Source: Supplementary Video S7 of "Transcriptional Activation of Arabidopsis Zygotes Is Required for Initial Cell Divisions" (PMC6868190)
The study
The authors culture isolated, self-pollinated Arabidopsis thaliana (Col-0) seeds with or without transcription inhibitors and follow the zygote or early embryo inside the seeds by spinning-disc live imaging, to test whether active transcription matters at this stage.

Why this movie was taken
It is one of the inhibitor-treated cultures: N5T medium with 0.5% DMSO and 250 µM triptolide (TPL), which induces degradation of RNA polymerase II components. (The supplement's legend says α-amanitin, but the main text gives 250 µM TPL, so the legend is probably a slip.) Green is H2B-GFP (nuclei) and red is tdTomato-RCI2b (plasma membrane), both driven by the WOX2 promoter, described as specific to zygotes and early embryos. Single panel; frames are described as maximum projections of 10 planes 1 µm apart, with contrast and brightness adjusted per channel. The clock shows time after incubation (hours:minutes), 01:00 to 22:00, 22 frames, about 1 h apart. Scale bar 50 µm.

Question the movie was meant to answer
What do the labelled zygote and its nucleus do over the recording in this medium, and does the zygote divide or not, and if so when?

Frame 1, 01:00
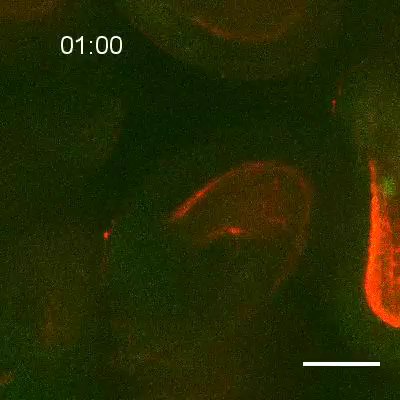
The system is the fertilised Arabidopsis seed, in which the zygote sits at the micropylar end of the embryo sac, beside the endosperm and enclosed by maternal integuments. In normal development the zygote elongates, moves its nucleus toward the apex and divides asymmetrically into a small apical cell, which founds most of the embryo, and a larger basal cell, which forms mainly the suspensor. Triptolide depletes RNA polymerase II components, so the experiment asks whether these steps need new transcripts or can run on stored RNA and protein. The reporters are themselves transcribed from the WOX2 promoter, so signal lasting under the drug could simply be stable protein.

At one hour, the seed at the field's edge carries strong tdTomato-RCI2b along a tapering, round-ended body, with one small, diffuse H2B-GFP patch near its narrow end. The body is cut off and over 100 µm long, too large for a zygote at this stage. It is most likely the embryo sac, because the study's other cultures show a sac of this shape outlined by tdTomato, with the zygote nucleus in its tapered micropylar arm. The patch is therefore probably the zygote's interphase nucleus, since no condensed chromosomes or paired nuclei are visible. The neighbouring, fully visible seed shows only weak curved outlines, probably its own embryo sac, and no clear nucleus, so its stage cannot be judged.

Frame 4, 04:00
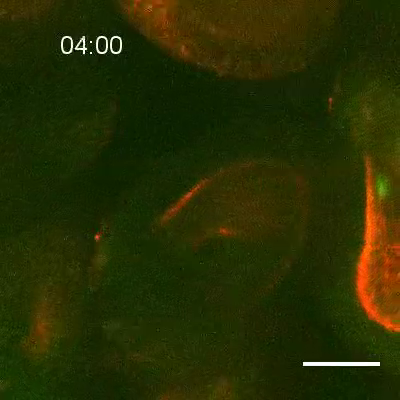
The labelled nucleus has not divided in the first four hours: one H2B-GFP patch persists throughout, in the narrow part of the body and still far from its rounded end. It shifts sideways together with the body, so this is seed drift rather than nuclear migration. The patch becomes somewhat brighter, narrower and better defined, but no chromosome plate or separating chromatin masses appear. The zygote, if this is its nucleus, is therefore probably still in interphase. Sharper focus could explain the change, as could modest chromatin compaction or continued translation of reporter mRNA made before the drug acted, so it does not show that transcription continues.

The tdTomato-outlined body changes gradually from a smooth taper to a narrow neck with a rounder swelling. Swelling of the embryo sac or seed tissue is possible, but drift that exposes a different optical section is at least as likely. Four hours without division cannot yet be called arrest, because an undrugged zygote might also still be waiting to divide.

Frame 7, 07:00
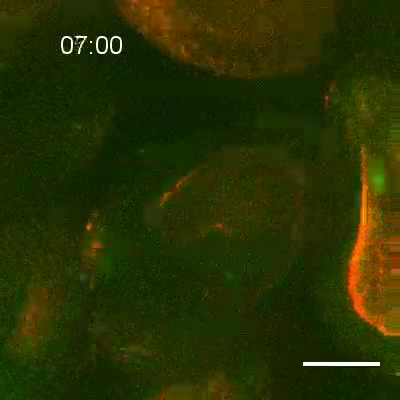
The edge seed's labelled nucleus still shows no sign of division after seven hours in triptolide. One H2B-GFP patch remains in the narrow neck, with no second nucleus, metaphase plate or new tdTomato-RCI2b crosswall. A mitosis could pass between hourly frames, but it should leave two daughter nuclei, and none is visible in the part of the body in view. The patch looks longer along the neck, but its edge is soft and compression blurs it, so this is weak evidence for nuclear stretching.

The nucleus moves a few micrometres together with the neck, again fitting seed drift rather than transport toward the apex. H2B-GFP persistence fits a stable, chromatin-bound histone and says little about ongoing transcription.

The fully visible seed now reveals a nucleus of its own: a faint, single H2B-GFP spot appears at 06:00 in the lower arm of its sac, a second candidate zygote nucleus. Gradual entry into focus is the likeliest reason, though accumulating reporter is possible. The sac's tdTomato-RCI2b meanwhile weakens. The same fading occurs in the study's DMSO culture, so it points to bleaching, focus change or normal reporter loss rather than to the drug. In that DMSO culture the zygote had already divided by 06:00, but zygotes start at different ages, so arrest here is unproven.

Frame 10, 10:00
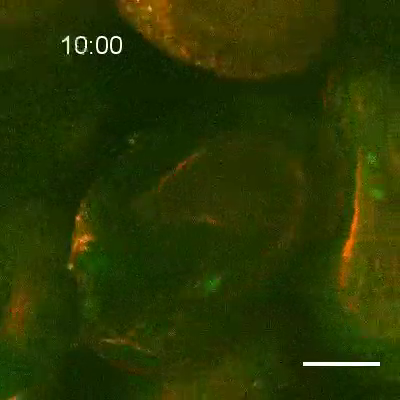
The edge seed's zygote has probably divided. Its single H2B-GFP nucleus at 08:00 is two at 09:00, similarly bright and about 15 µm apart along the neck, and they are about 24 µm apart by 10:00. One has moved toward the sac's rounded, chalazal end, as an apical daughter would, while the other remains toward the micropyle. The neck wall shifts only a micrometre or two as the pair appears, so drift is a poor explanation. Zygotes dividing in the study's DMSO culture and in its sister 250 µM inhibitor culture (Video S8) show the same sequence, with daughters first 12–20 µm apart and 19–25 µm apart by 10:00. The mitosis, missed between hourly frames, may have run on proteins and mRNA stored before triptolide took hold. Compression blurs this edge, and no tdTomato-RCI2b crosswall is visible. The Video S8 pair also lacked a clear wall at first, so its absence is weak evidence against division. Nuclear fragmentation remains less likely.

tdTomato-RCI2b fades from the rounded end of the sac, while the neck stays labelled. Focus loss probably adds to the gradual fading also seen without the drug, so membrane deterioration need not be invoked.

In the fully visible seed, the H2B-GFP nucleus sharpens as the seed shifts and stays single, so this second candidate zygote shows no division.

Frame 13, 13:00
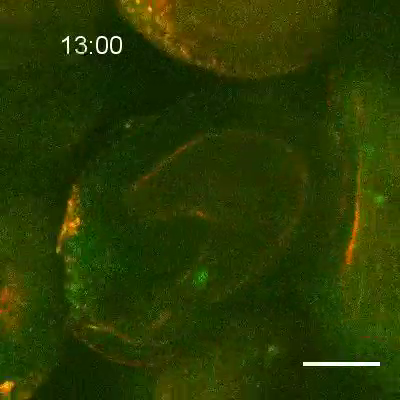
The best-placed candidate zygote still has not divided after 13 hours in triptolide. In the fully visible seed, the curved outline is now clearer and traces the embryo sac. One H2B-GFP nucleus lies in its narrowing arm, probably toward the micropyle. It stays a single compact spot, with no chromatin plate, sister nucleus or crosswall, and it shifts about as far as nearby sac structures, so seed drift explains its movement. This fits a cell held in interphase, perhaps for lack of newly transcribed division genes, but delay is also possible. From 11:00 a diffuse tdTomato patch is discernible about 35 µm to its micropylar side.

In the edge seed, the two nuclei move farther apart, from about 24 to 32 µm, levelling off after 12:00. The nucleus toward the rounded end stays compact, while the micropylar one becomes faint and diffuse. Spreading daughters with a brighter apical nucleus also follow zygotic division in the study's DMSO and Video S8 cultures, so this supports a division here. The fainter basal nucleus is probably leaving focus, although degeneration is possible, and no wall is yet visible.

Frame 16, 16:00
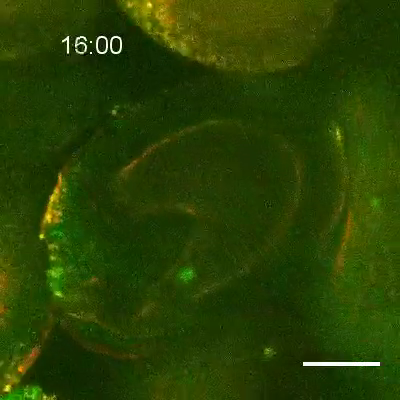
The candidate zygote in the fully visible seed remains undivided after 16 hours in triptolide. Its H2B-GFP stays a single nucleus, about 10 µm across, with no sister nucleus, chromatin plate or tdTomato-RCI2b crosswall. The nucleus shifts roughly 10 µm, much as the sac outline and seed margin do, so it is mostly being carried by drift. It ends rounder and slightly brighter, probably through better focus; its intact outline argues against fragmentation. Prolonged interphase fits a shortage of newly made division transcripts, but slow progress remains possible.

Maternal cells along the seed margin continue to gain a cell-by-cell, granular signal in the GFP channel, a rise under way since the first hours. WOX2 should be silent there, so this is probably autofluorescence from plastids or from phenolics in stressed or ageing integument, though focus and contrast scaling could contribute.

In the edge seed, the diffuse basal nucleus almost disappears, while the compact apical one dims only slightly and stays single. The membrane line shortens and another layer enters view, so changing focus probably explains the loss of the basal nucleus. Nothing indicates that the apical daughter has divided again.

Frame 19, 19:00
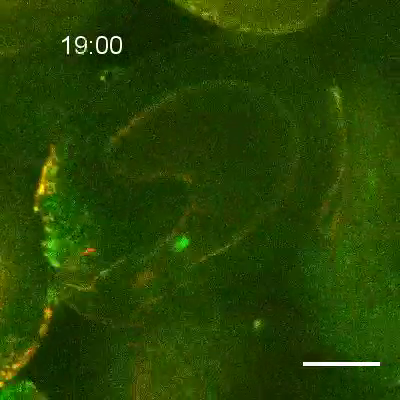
The candidate zygote remains undivided after 19 hours in triptolide: its H2B-GFP still marks one nucleus about 10 µm across, with no sister nucleus or tdTomato-RCI2b crosswall. The nucleus brightens most between 16:00 and 17:00, before the whole seed jumps at 18:00, and changes less afterwards. The jump therefore cannot explain most of the rise; earlier focus change or accumulating, maturing reporter could. Chromosome condensation is unlikely, because the nucleus does not narrow into a metaphase plate or resolve into two in the following frames. The nucleus moves about 20 µm, much as the sac outline and margin do, giving no evidence of migration within the cell. It also keeps a coherent outline, which fits a surviving interphase cell short of newly made division factors better than one breaking down, though stable H2B-GFP is not proof of viability.

The sac walls now show more clearly as lines converging toward the seed margin, supporting the micropylar placement of this nucleus. In the edge seed, the remaining apical nucleus nearly vanishes at the same jump and is partly visible again at 19:00, so it has changed focus rather than broken down.

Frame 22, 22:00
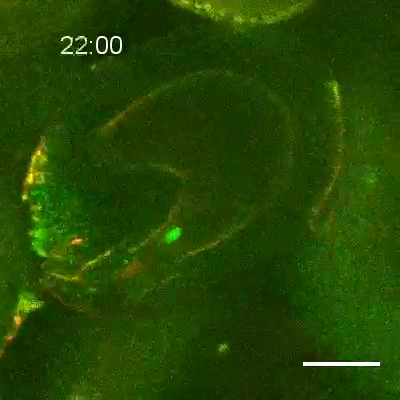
The candidate zygote ends the recording undivided: at 22 hours in triptolide its H2B-GFP still marks a single compact nucleus about 10 µm across, with no chromatin plate, sister nucleus or tdTomato-RCI2b crosswall. Its outline stays slightly oval and coherent, which fits interphase better than chromatin breakdown. The nucleus is carried about 8 µm along with the sac walls and seed margin, so nothing indicates migration toward the cell's apex.

The diffuse tdTomato patch still lies about 35 µm to the micropylar side, at a nearly constant distance. It is probably the zygote's basal membrane: in another inhibitor culture of the study (Video S9), an undivided zygote shows just such a labelled base about 40 µm from its nucleus. A degenerating synergid remains possible, as no complete cell outline is visible here.

Loss of RNA polymerase II would probably deprive the zygote of new transcripts needed for mitotic entry. The DMSO culture divided by 06:00, so DMSO and culture alone need not block division, but one control seed of uncertain starting age cannot exclude delay. In the edge seed, the apical nucleus recovers to nearly its earlier contrast from 20:00 and is still single, while its basal sister stays out of view. The two seeds therefore probably differ, one zygote having divided and one not.

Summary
In the fertilised Arabidopsis seed, the zygote normally elongates, polarises and divides asymmetrically into apical and basal cells. Triptolide depletes RNA polymerase II components, so the culture tests whether this needs new transcripts or can run on stored RNA and protein. WOX2-driven H2B-GFP marks chromatin but is stable, so its persistence does not show continuing transcription.

In the fully visible seed, a nucleus is faintly detectable from 06:00 and clear by about 10:00, in the narrowing arm of the embryo sac. It remains one compact nucleus to 22:00, about 10 µm across, and moves mainly with the seed. This fits prolonged interphase, probably for want of new transcripts supporting mitotic entry.

In the edge seed, one H2B-GFP nucleus becomes two between 08:00 and 09:00. They spread from about 15 µm to 24 µm by 10:00 and 32 µm by 12:00, as daughter nuclei do in the study's DMSO culture. The zygote there has therefore probably divided. The basal nucleus is almost lost from view by 16:00, probably through focus, while the apical one stays single and is visible again at 22:00. tdTomato-RCI2b fades from the sac in both seeds, but it also fades in DMSO, so this is not a sign of drug damage.

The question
The movie gives two answers. The central zygote shows no division: every frame from 06:00 to 22:00 shows one nucleus, without a sister nucleus, chromatin plate or crosswall. It also shows no clear migration within its cell from 10:00 on. Before 06:00 it cannot be followed, and no complete membrane outline proves that it is the zygote, although its position matches zygote nuclei in the study's other cultures.

The edge zygote probably divided between 08:00 and 09:00, and no further division is visible there. No wall confirms this, and compression blurs that edge. The sister 250 µM inhibitor culture (Video S8) also divides, by 06:00, and is still at two nuclei at 22:00. By contrast, the 500 µM triptolide culture (Video S6) keeps one nucleus to 27:00. The block may therefore be incomplete at 250 µM, or may depend on how far the zygote had progressed. The DMSO zygote divided by 06:00, which fits a drug effect in the central seed, but more seeds of known age are needed.

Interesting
1. The central embryo sac seems to enlarge: its lumen between opposing walls widens gradually from about 37 µm at 01:00 to 62 µm at 22:00. In the DMSO culture a similar width grows from about 36 to over 70 µm by 13:00. Turgor-driven endosperm expansion may thus continue, perhaps more slowly, while the zygote stalls, but tilt or focus could mimic part of it. Confidence is moderate. Measuring sac volume in deeper stacks, with osmotic controls, would test it.

2. The nucleus stays about 35 µm from a diffuse tdTomato patch on the micropylar side, visible from 11:00. In Video S9 a comparable patch, about 40 µm away, is the base of an undivided, elongated zygote. The central zygote may therefore already be elongated and polarised, placing the block after elongation. Confidence is moderate, because the patch could still be a degenerating synergid. A complete membrane stack with egg-cell and synergid markers would distinguish them.

3. The nuclear H2B-GFP brightens steadily from 06:00 to 22:00, roughly tenfold above background, and not only at the seed's jump at 18:00. Translation of stored mRNA, GFP maturation or incomplete inhibition could contribute, but entry into focus and contrast scaling are likely contributors; in Video S6 the undivided nucleus brightens only slightly and then dims. Confidence is low. Unscaled quantification with cycloheximide, nascent-RNA labelling and a cell-cycle reporter would help.

